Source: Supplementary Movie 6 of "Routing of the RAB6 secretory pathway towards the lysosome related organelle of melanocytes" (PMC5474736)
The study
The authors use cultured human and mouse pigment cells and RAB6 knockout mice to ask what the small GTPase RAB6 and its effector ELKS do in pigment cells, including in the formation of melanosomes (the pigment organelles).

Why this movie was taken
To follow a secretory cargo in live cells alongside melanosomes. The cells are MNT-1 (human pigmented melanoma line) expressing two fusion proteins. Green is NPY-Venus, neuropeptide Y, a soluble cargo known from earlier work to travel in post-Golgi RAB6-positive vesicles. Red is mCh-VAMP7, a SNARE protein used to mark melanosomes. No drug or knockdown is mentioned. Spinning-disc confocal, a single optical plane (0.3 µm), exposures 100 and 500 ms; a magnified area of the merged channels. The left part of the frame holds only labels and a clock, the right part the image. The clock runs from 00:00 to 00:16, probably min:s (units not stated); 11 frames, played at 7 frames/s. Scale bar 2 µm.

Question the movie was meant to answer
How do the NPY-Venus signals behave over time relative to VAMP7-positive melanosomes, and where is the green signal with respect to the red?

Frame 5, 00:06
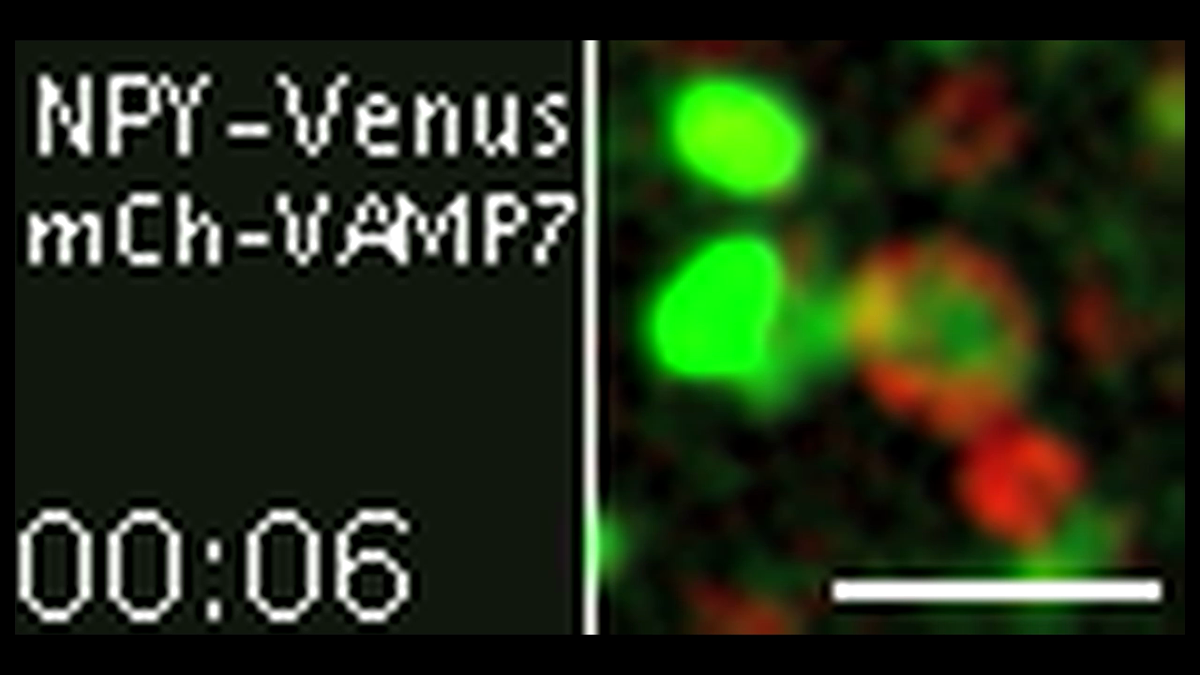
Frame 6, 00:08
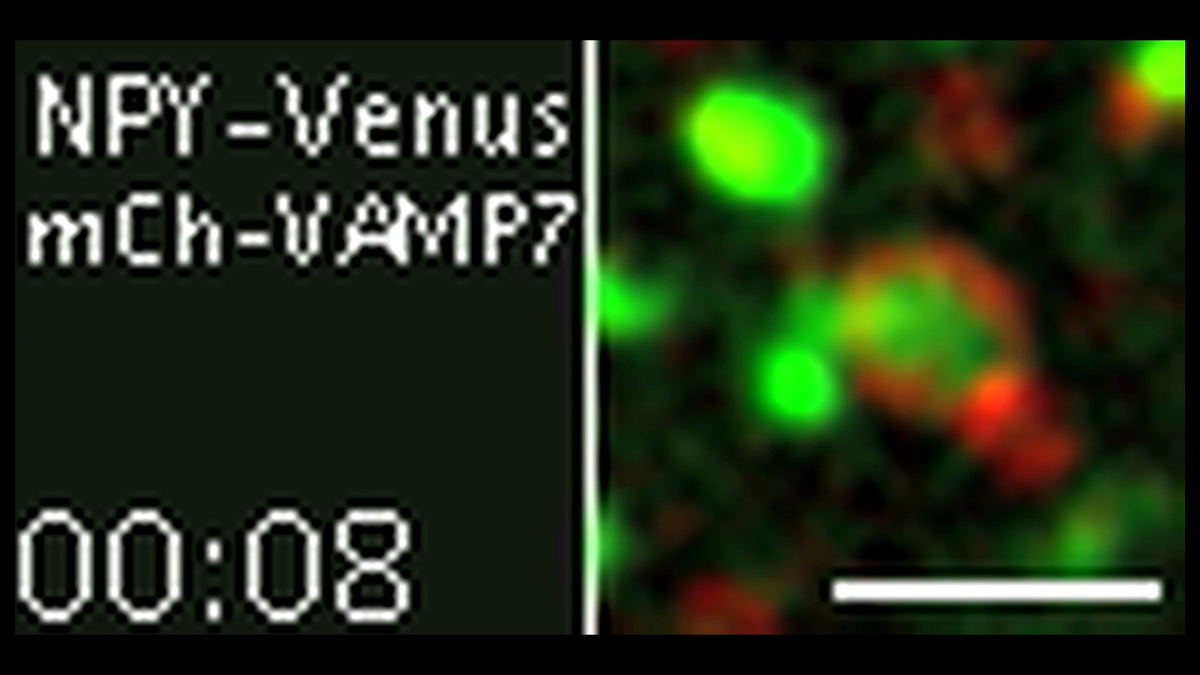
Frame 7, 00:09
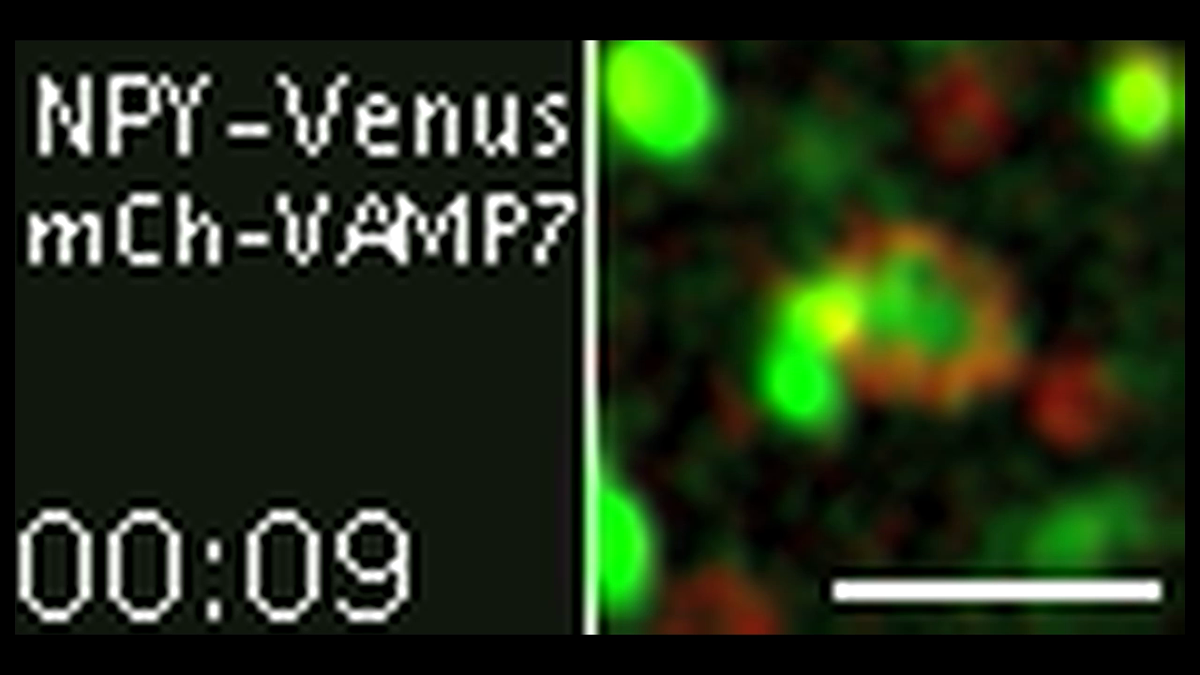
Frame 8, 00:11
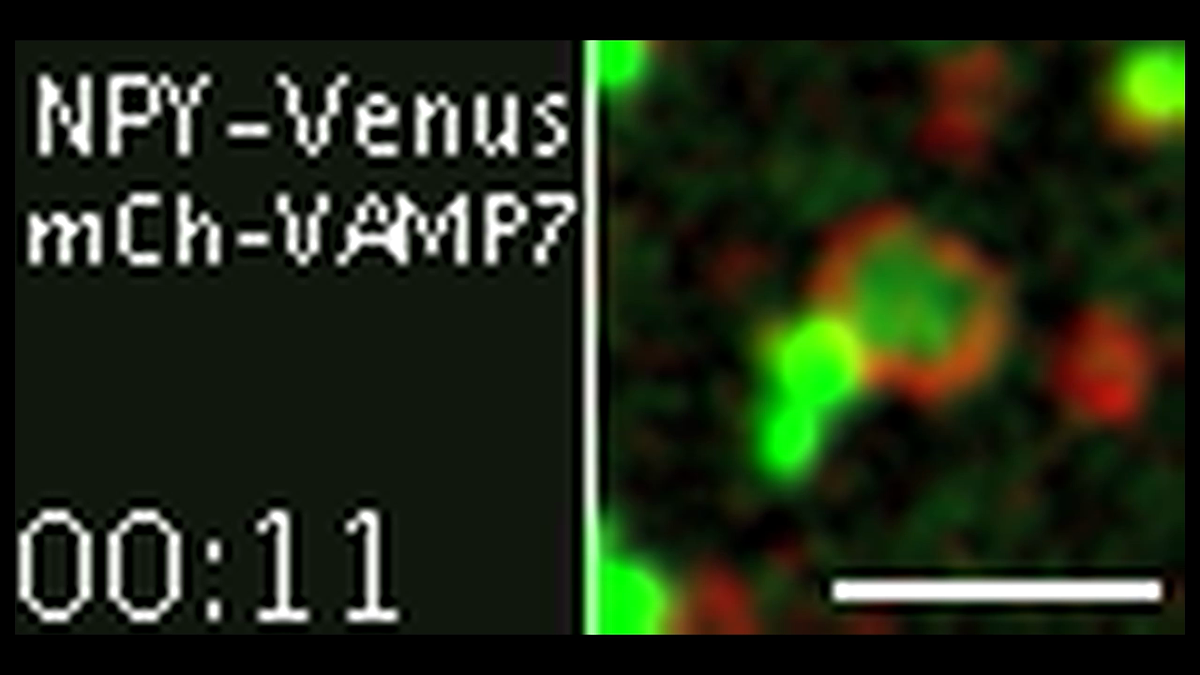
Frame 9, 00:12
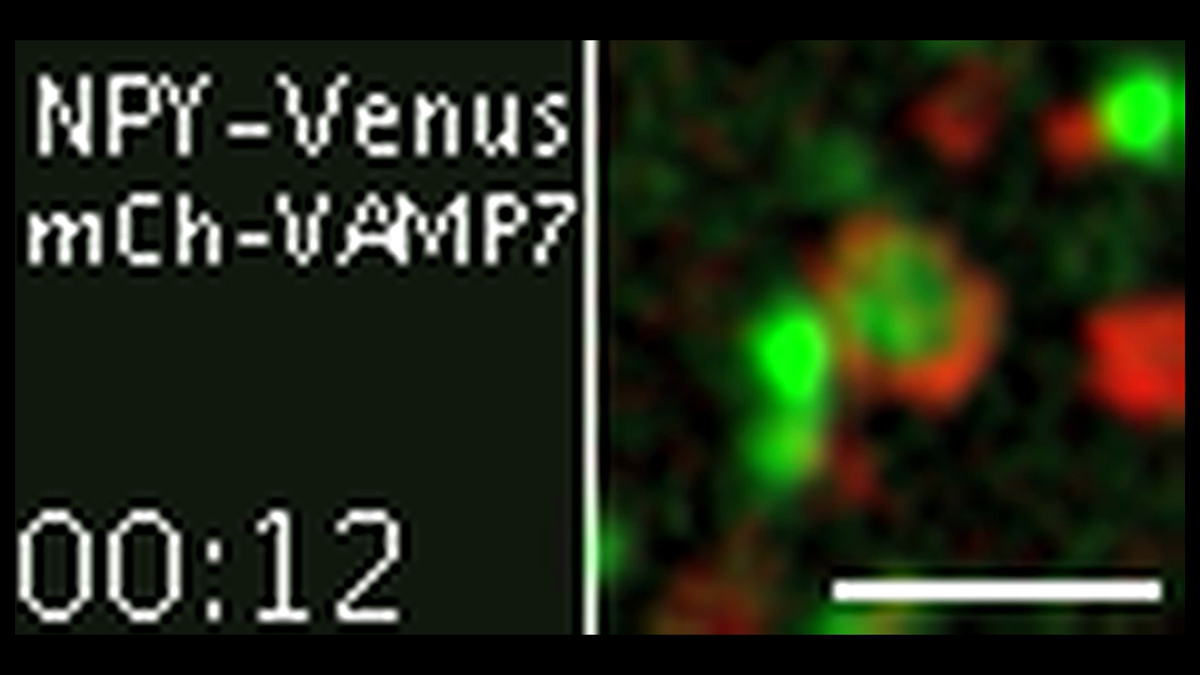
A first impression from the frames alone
A short-lived VAMP7-rich spot forms at the contact, peaks near 00:09 and vanishes as the carrier loosens. Frames: VAMP7 overlaps NPY at the link at 00:06, is strongest at 00:09, retreats at 00:11 and is gone at 00:12. The equally bright outer lobe lacks VAMP7 at 00:09, against simple bleed-through. The peak comes after the main luminal gain. Inference: this may be SNARE gathering, or VAMP7 retrieval after fusion. Established: VAMP7 is known to recycle from melanosomes in tubular carriers. If the bent body is such a tubule, some NPY could be leaving the melanosome, so the direction of transfer is open.

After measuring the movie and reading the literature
One-frame VAMP7 spot, probably overlap of moving membranes
At one contact between an NPY carrier and a pigment organelle a bright VAMP7 spot is seen in a single frame; overlap of a moving VAMP7-bearing membrane with an uneven rim, recorded at two different moments, probably explains it, but one event cannot settle that.

What the claim needs and lacks: simultaneous colours, many contacts and a marker of fusion or recycling. None is available, so cause is untested. The count is one bright frame at one contact on one melanosome.

The question was whether VAMP7, a SNARE of the melanosome membrane, gathers briefly where an NPY carrier touches the organelle. The spot is seen. At 00:09 the red channel alone shows a patch 0.30 um wide at about 225 grey levels on a rim of 131, also visible in the paper's separate mCherry strip. It is not leaking green: the saturated outer lobe has red of 6.

The described rise and fall is not confirmed. Contact-side red runs 122, 180, 146, 225, 157, 122 over frames 4-9; at frame 6 the NPY bridge is present and red is at rim level. Whether the spot follows the luminal gain cannot be told at 1.55 s sampling.

How unusual is it? With a better ring fit, 1 of 34 free-rim spots matches its strength and none its brightness, whereas 2 of 6 spots beside bright NPY do. The contact excess gives p=0.048 over seven frames, 0.11 for frames 5-9 and 0.16 without frame 7. This speaks against simple patchiness. It does not show gathering, because the other strong contact, in frame 2, lies at the tip of a carrier that carries its own red signal in later frames, and because a small red vesicle meeting the rim gives 255 in frame 6.

Overlap is therefore the best account, about 70%. Two carriers in the field have enough red to supply the excess. For moving carriers red lies ahead of green, a fraction 0.45 of the next step over eight steps (jackknife 0.29-0.52); the reverse direction explains nothing. This implies red is captured later, an inference since the stated order was not found. The weak point: red does not follow the inner lobe into frame 8, and no separate vesicle is seen arriving.

Other movies do not decide it. Movie 5 has 0 of 27 enriched frames at one docked RAB6 carrier, but the test finds only 8 of 27 injected spots. Movie 1 does not resolve rings.

The paper shows these frames, reports NPY transfer, and plots a stronger near-side VAMP7 peak without comment; Supplementary Fig. 3 has no NPY-VAMP7 data. The nearest other paper opened, PMC4582192, links VAMP7 to melanosome fusion but not, in the passages read, to such a spot. Gathering or retrieval stays possible, and net NPY exit is not supported.

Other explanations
1. VAMP7 gathering at the fusion site (about 11%). For: right place, near the luminal maximum, enriched contacts (p=0.048, 7 frames). Against: 1 frame; frame 6 bridge without it; p=0.16 without frame 7; the frame 2 contact also has a spot, without a sustained luminal gain (normalised 0.74, 1.24, 0.92 in frames 2-4, noisy).
2. VAMP7 retrieval into a tubule, with or without NPY leaving (about 9%). For: retrieval is established (cited); faint red streak in frame 7; red patches of about 100 near the carrier in frame 9. Against: departing carrier red is 22-34 in frames 9-10; lumen ends at 131-148 against 103-120 before, so net NPY exit is not supported.
3. Rim patchiness alone (about 8%): 1 of 34 free-rim spots as strong, 0 of 34 as bright.
4. Bleed-through or processing (about 2%): outer lobe red 6 at saturated green; denoising may sharpen patches.

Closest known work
PMC5474736 (source, opened): same event; reports NPY transfer, not the VAMP7 spot.
PMC4582192 (Jani 2015, opened), nearest other paper: STX13-VAMP7 as machinery for endosome-melanosome delivery, live GFP-VAMP7 rings. Same SNARE and organelle; in the passages read no transient spot at a carrier contact. What would be left as new is only that spot and its timing, which 1 event does not establish.
PMC4690521 (opened): model of STX13 on carriers pairing with VAMP7 on melanosomes; no contact kinetics in the passages read.
PMC7674556 (opened): VAMP7 removal from Paneth granules, citing BLOC-3-dependent retrieval from melanosomes; different cell, no live contact in the passages read.
PMC8186482 (opened): kiss-and-run and tethering after VAMP7/VAMP8 knockout in HeLa.
Two papers recalled on melanosome tubules and VAMP7 retrieval could not be opened by guessed id; leads only.

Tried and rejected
Bleed-through: rejected. Net NPY exit: lumen does not fall below its start. VAMP7 resident on the inner lobe: little red follows into frames 8-9. My first reading that the spot is ordinary rim patchiness was narrowed: after a better ring fit only 1 of 34 free-rim spots is as strong. My first reading of Movie 5 as a clear negative was dropped: the test finds only 8 of 27 injected spots. Movie 1 as a control: rings not resolved. Backward lag (red before green): explains nothing.

